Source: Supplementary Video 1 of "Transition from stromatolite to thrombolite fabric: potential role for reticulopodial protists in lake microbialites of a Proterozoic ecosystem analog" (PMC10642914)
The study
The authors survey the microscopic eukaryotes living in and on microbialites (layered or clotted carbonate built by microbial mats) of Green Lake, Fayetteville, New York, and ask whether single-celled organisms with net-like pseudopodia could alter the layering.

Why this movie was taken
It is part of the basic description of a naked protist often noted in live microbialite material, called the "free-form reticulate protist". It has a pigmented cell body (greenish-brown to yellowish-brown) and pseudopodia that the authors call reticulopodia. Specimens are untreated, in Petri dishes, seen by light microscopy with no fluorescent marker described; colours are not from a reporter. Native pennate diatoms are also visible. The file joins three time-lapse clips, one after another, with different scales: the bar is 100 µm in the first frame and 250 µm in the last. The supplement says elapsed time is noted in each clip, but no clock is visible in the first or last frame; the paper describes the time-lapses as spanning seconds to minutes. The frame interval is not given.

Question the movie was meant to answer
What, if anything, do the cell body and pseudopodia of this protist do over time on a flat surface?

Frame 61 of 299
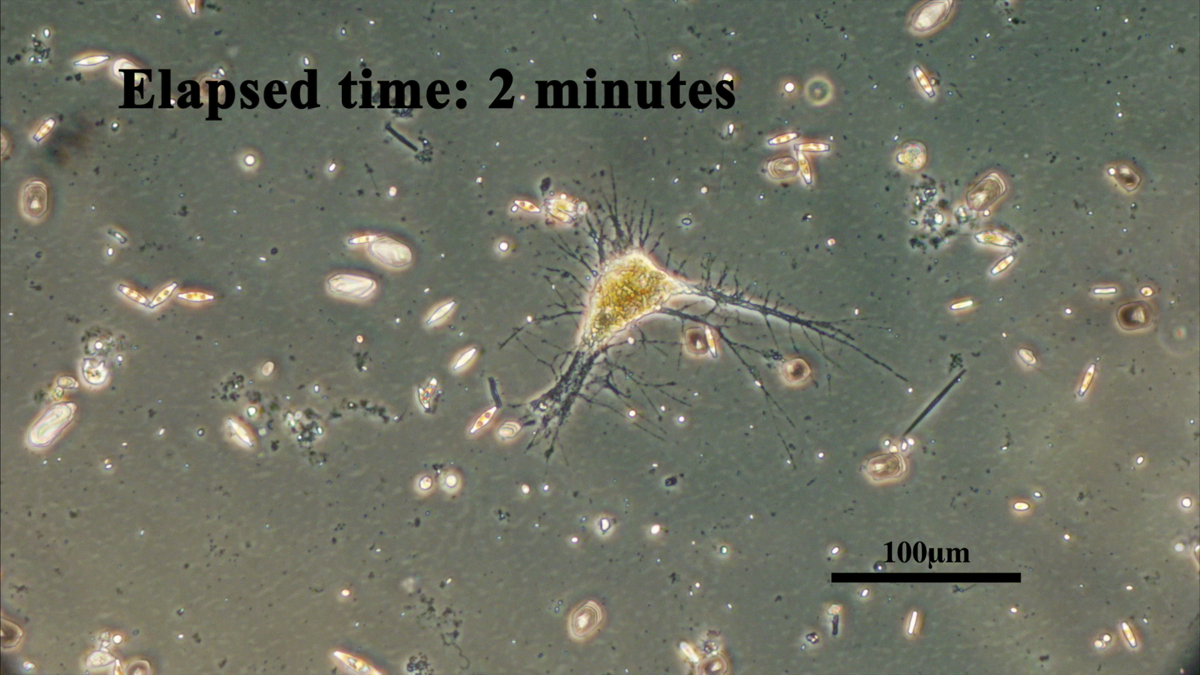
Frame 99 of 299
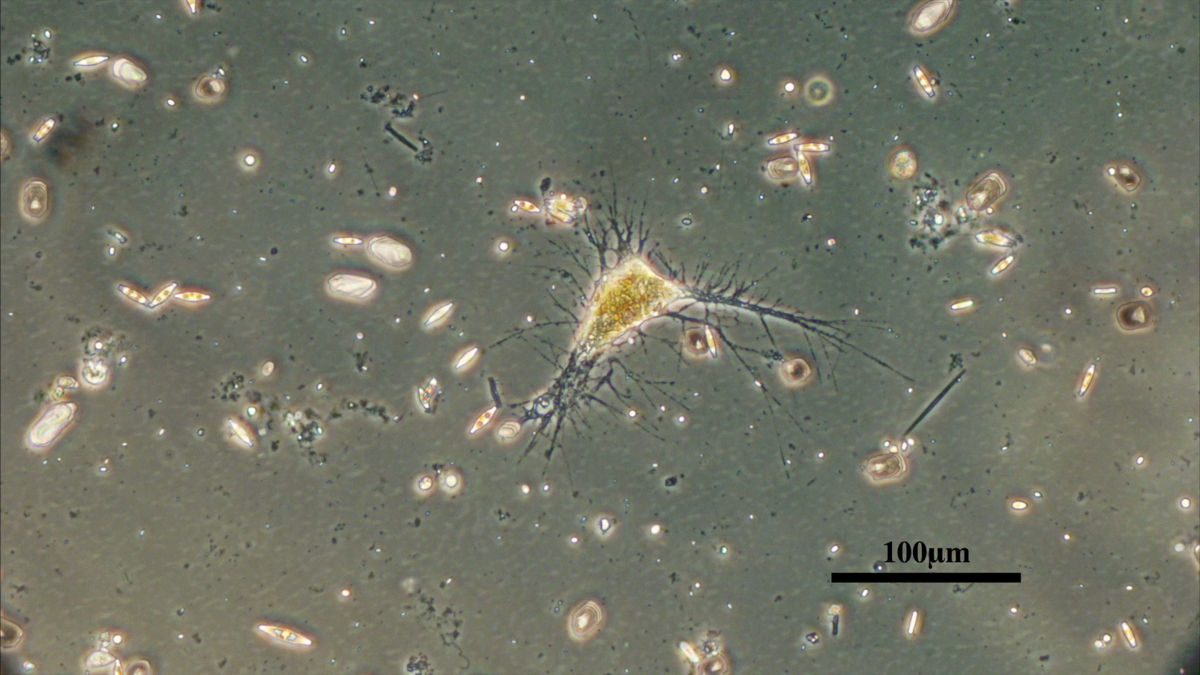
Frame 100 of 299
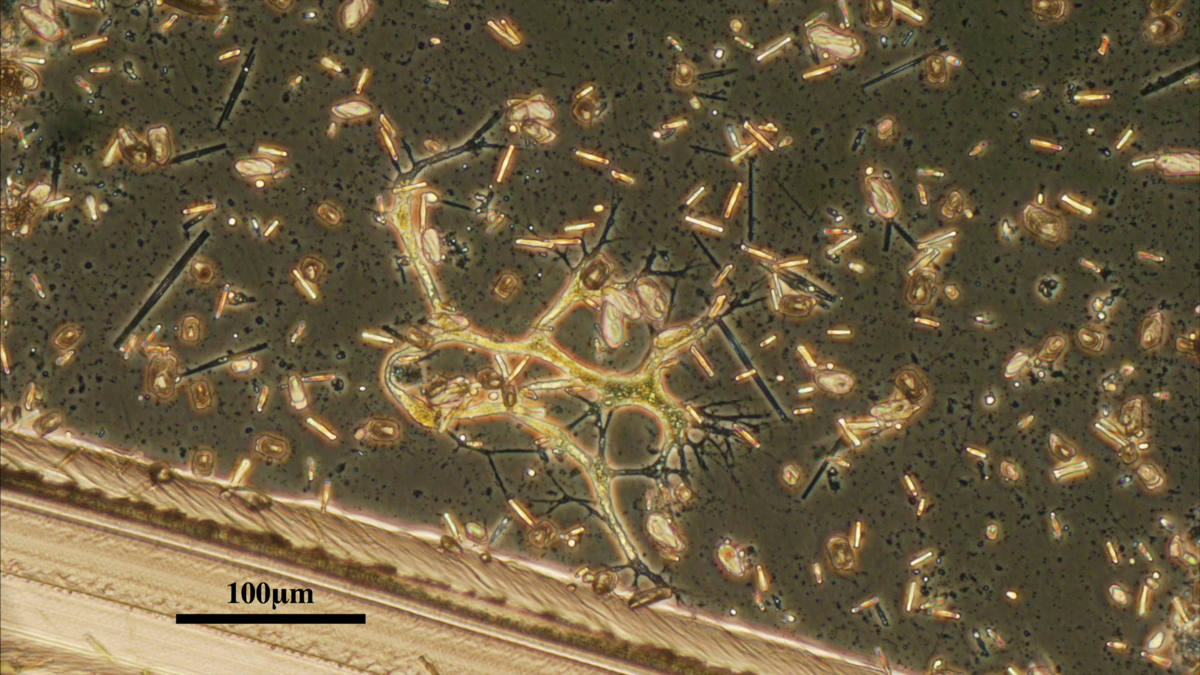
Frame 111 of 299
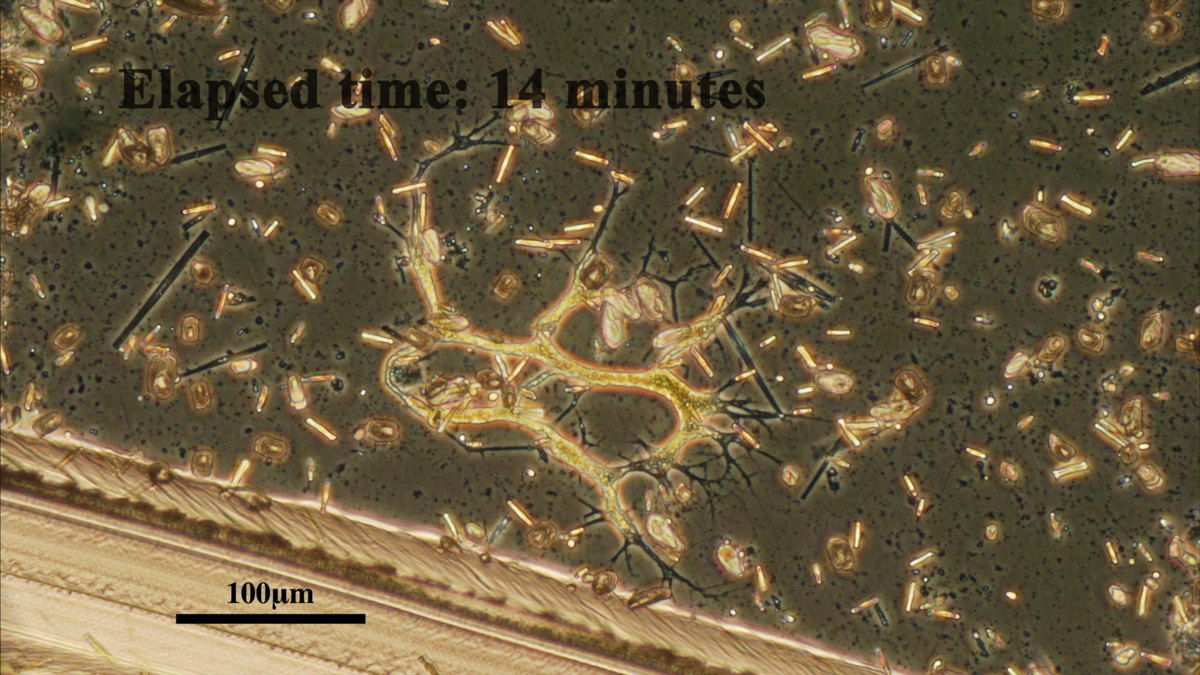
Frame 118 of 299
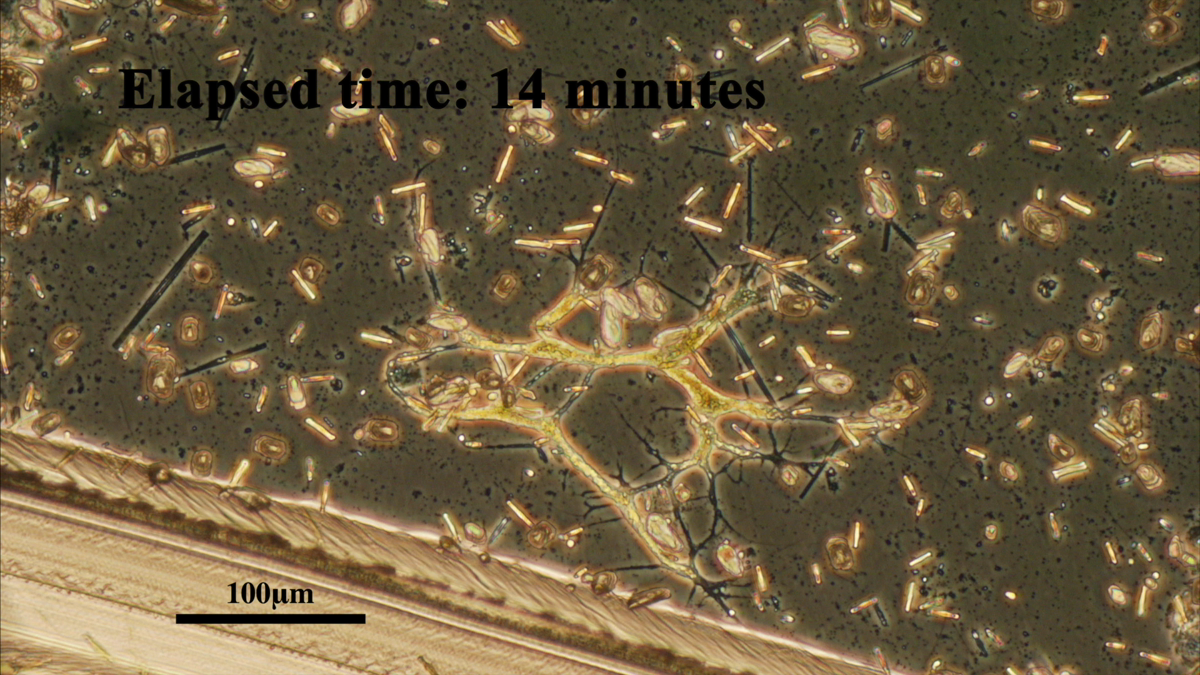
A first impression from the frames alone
A pale ring like a vacuole appears far out in a pseudopodium, where a small bright particle had been. Seen: a small bright dot lies at the margin of the lower trunk in the early frames. By about frame 86, and clearly in frames 94-99, the same site holds a larger pale ring with a distinct rim inside the dark trunk, while the nearby large diatoms do not move. The notes report no capture but only followed the diatoms. Inference: this may be uptake of a small particle into a vacuole within the pseudopodium, far from the body, or a fluid vacuole carried or formed there. In other net-forming protists prey can be handled in the pseudopodia, so local feeding on bacteria-sized or slightly larger items is plausible. The evidence is one small structure over a few exposures.

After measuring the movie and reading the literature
Pale pocket opens beside grain in pseudopodium
In one cell, within about 30 seconds, a pale pocket 8–10 µm wide opens beside and partly around a bright grain near the end of a pseudopodium, but the film cannot show whether it is a feeding vacuole or just a gap between merging strands.

This rests on one pocket beside one grain in one cell, clear in two of nine exposures. The decisive tests, a focus series, a membrane or pH dye and a longer film, cannot be run on this movie.

The protist in clip 1 sends a broad trunk to the lower left, its frayed end near two diatoms. The first reader saw a bright dot there give way to a pale ring. The clip contains nine exposures, about 15 s apart, each held for about eleven frames.

The ring is real. Nothing like it is present to frame 66. Small pale spots appear at 67-77, two lobes at 78-88 and a U-shaped pocket at 89-99, about 8 µm across inside and 10 µm with its rim. Codec refresh, drift and focus do not explain it.

The dot is not replaced. It is present in all nine exposures, shifts about 3.5 µm towards the trunk and ends at the upper edge of the pocket. Nearby trunk texture did not clearly move the same way, though matching there is weak. So a pale space opens beside and partly around a grain the trunk already touched at the start; no uptake is recorded.

Vacuole or gap? Undecided. Gaps between dark strands and watery vacuoles both look pale in this kind of contrast. The pocket's brightness is close to pockets outside the trunk (196 against 184-193), and a wedge between branches has an equally strong wall. Figure 4A shows many rounded, pale, dark-rimmed openings between pseudopods, some with a speck inside. Against a gap, the ring is the most dark-enclosed of 42 pocket sightings, but other pockets come close, including one that looks like a strand-bounded loop (0.69 against 0.64); the outline is smooth and lobes seem to fuse. I favour a gap (about 50%) over a food vacuole (27%) or merged fluid vacuoles (20%). The cause is inferred throughout.

The authors report no feeding in the passages read, and doubt that the cell feeds much, though they suggest heterotrophy in low light. If it were feeding, the nearest known case I opened is Guanchochroma, whose net carries food vacuoles to its cell bodies; Leucomyxa, another relative, eats bacteria. What would be new is only a vacuole forming beside a tracked grain in this protist.

Interest is modest. Original stills with a focus series, or beads and a pH dye, would settle it: a space that travels to the body with its grain favours a vacuole; one that opens to the outside refutes it.

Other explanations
1. Food vacuole swelling round an ingested grain, about 27%. For: the same grain is followed 9 of 9 exposures, moves 3.5 µm trunkward, ends in a pale rimmed space; a relative carries food vacuoles in its pseudopodial net. Against: the grain already touched the trunk at frame 5, so no uptake step is seen; the space opens eccentrically beside it; no return to the body; the film ends.
2. Fluid vacuole or fused vacuoles beside an unrelated grain, about 20%. For: pale spots at 72 become one at 89; the paper cites C. labyrinthuloides as well vacuolated. Against: brightness close to outside pockets, no depth information.
3. Focus, compression or drift artefact, about 3%. Against: stable static dots, same look before and after the refresh.
Phase-type contrast makes small gaps and low-index vacuoles both pale (established knowledge), so brightness cannot separate these.

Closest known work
PMC4489749 (passages opened), nearest: Guanchochroma wildpretii, in the same wider clade; 'particles such as food vacuoles are transported' through fused reticulopodia to the main cell bodies. Same: vacuoles in net pseudopodia away from the body. Differs: loricate marine species; formation of a vacuole not shown in the passages read. Left as new here, if it is a vacuole: it forming beside a tracked grain, in this lake protist; otherwise nothing.
PMC11528492 (passages opened): Leucomyxa plasmidifera, colourless bacterivorous relative with bulbous protrusions moving both ways in its threads; no vacuole forming in a pseudopod in the passages read.
PMC11358034 (passages opened): Strigomyxa ruptor, unrelated amoeba; vacuole first fits the prey closely, later expands; much larger prey.
PMC10642914 (source, opened): meshes in Fig. 4A. Archer 1875 and Wenderoth 1999 were not read and may describe feeding.

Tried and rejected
Dot replaced by ring: rejected. Stage drift, focus, codec refresh: rejected. Withdrawn: my earlier statement that the grain moves with the trunk. Patch matching gives the grain's patch a net +5,-2 px, but a neighbouring trunk patch at (560,400) -2,+7 px and one at (590,360) about -1,+5; matching in the trunk is weak (0.45-0.89), so co-motion is not supported and independent motion not proved. Also withdrawn: that a complete wall favours a vacuole, since a wedge between branches has an equal wall. Brightness as a test fails. Centroid tracker jumped to the pale space in the last exposure, so local maxima were used. Radial rim test not diagnostic: it finds a minimum even at frame 62. Flooding test depends on seed and crop and gave null values. Against my preferred gap reading: the ring ranks first of 42 in dark enclosure. Nine literature searches returned no paper on Chlamydomyxa feeding besides the source.

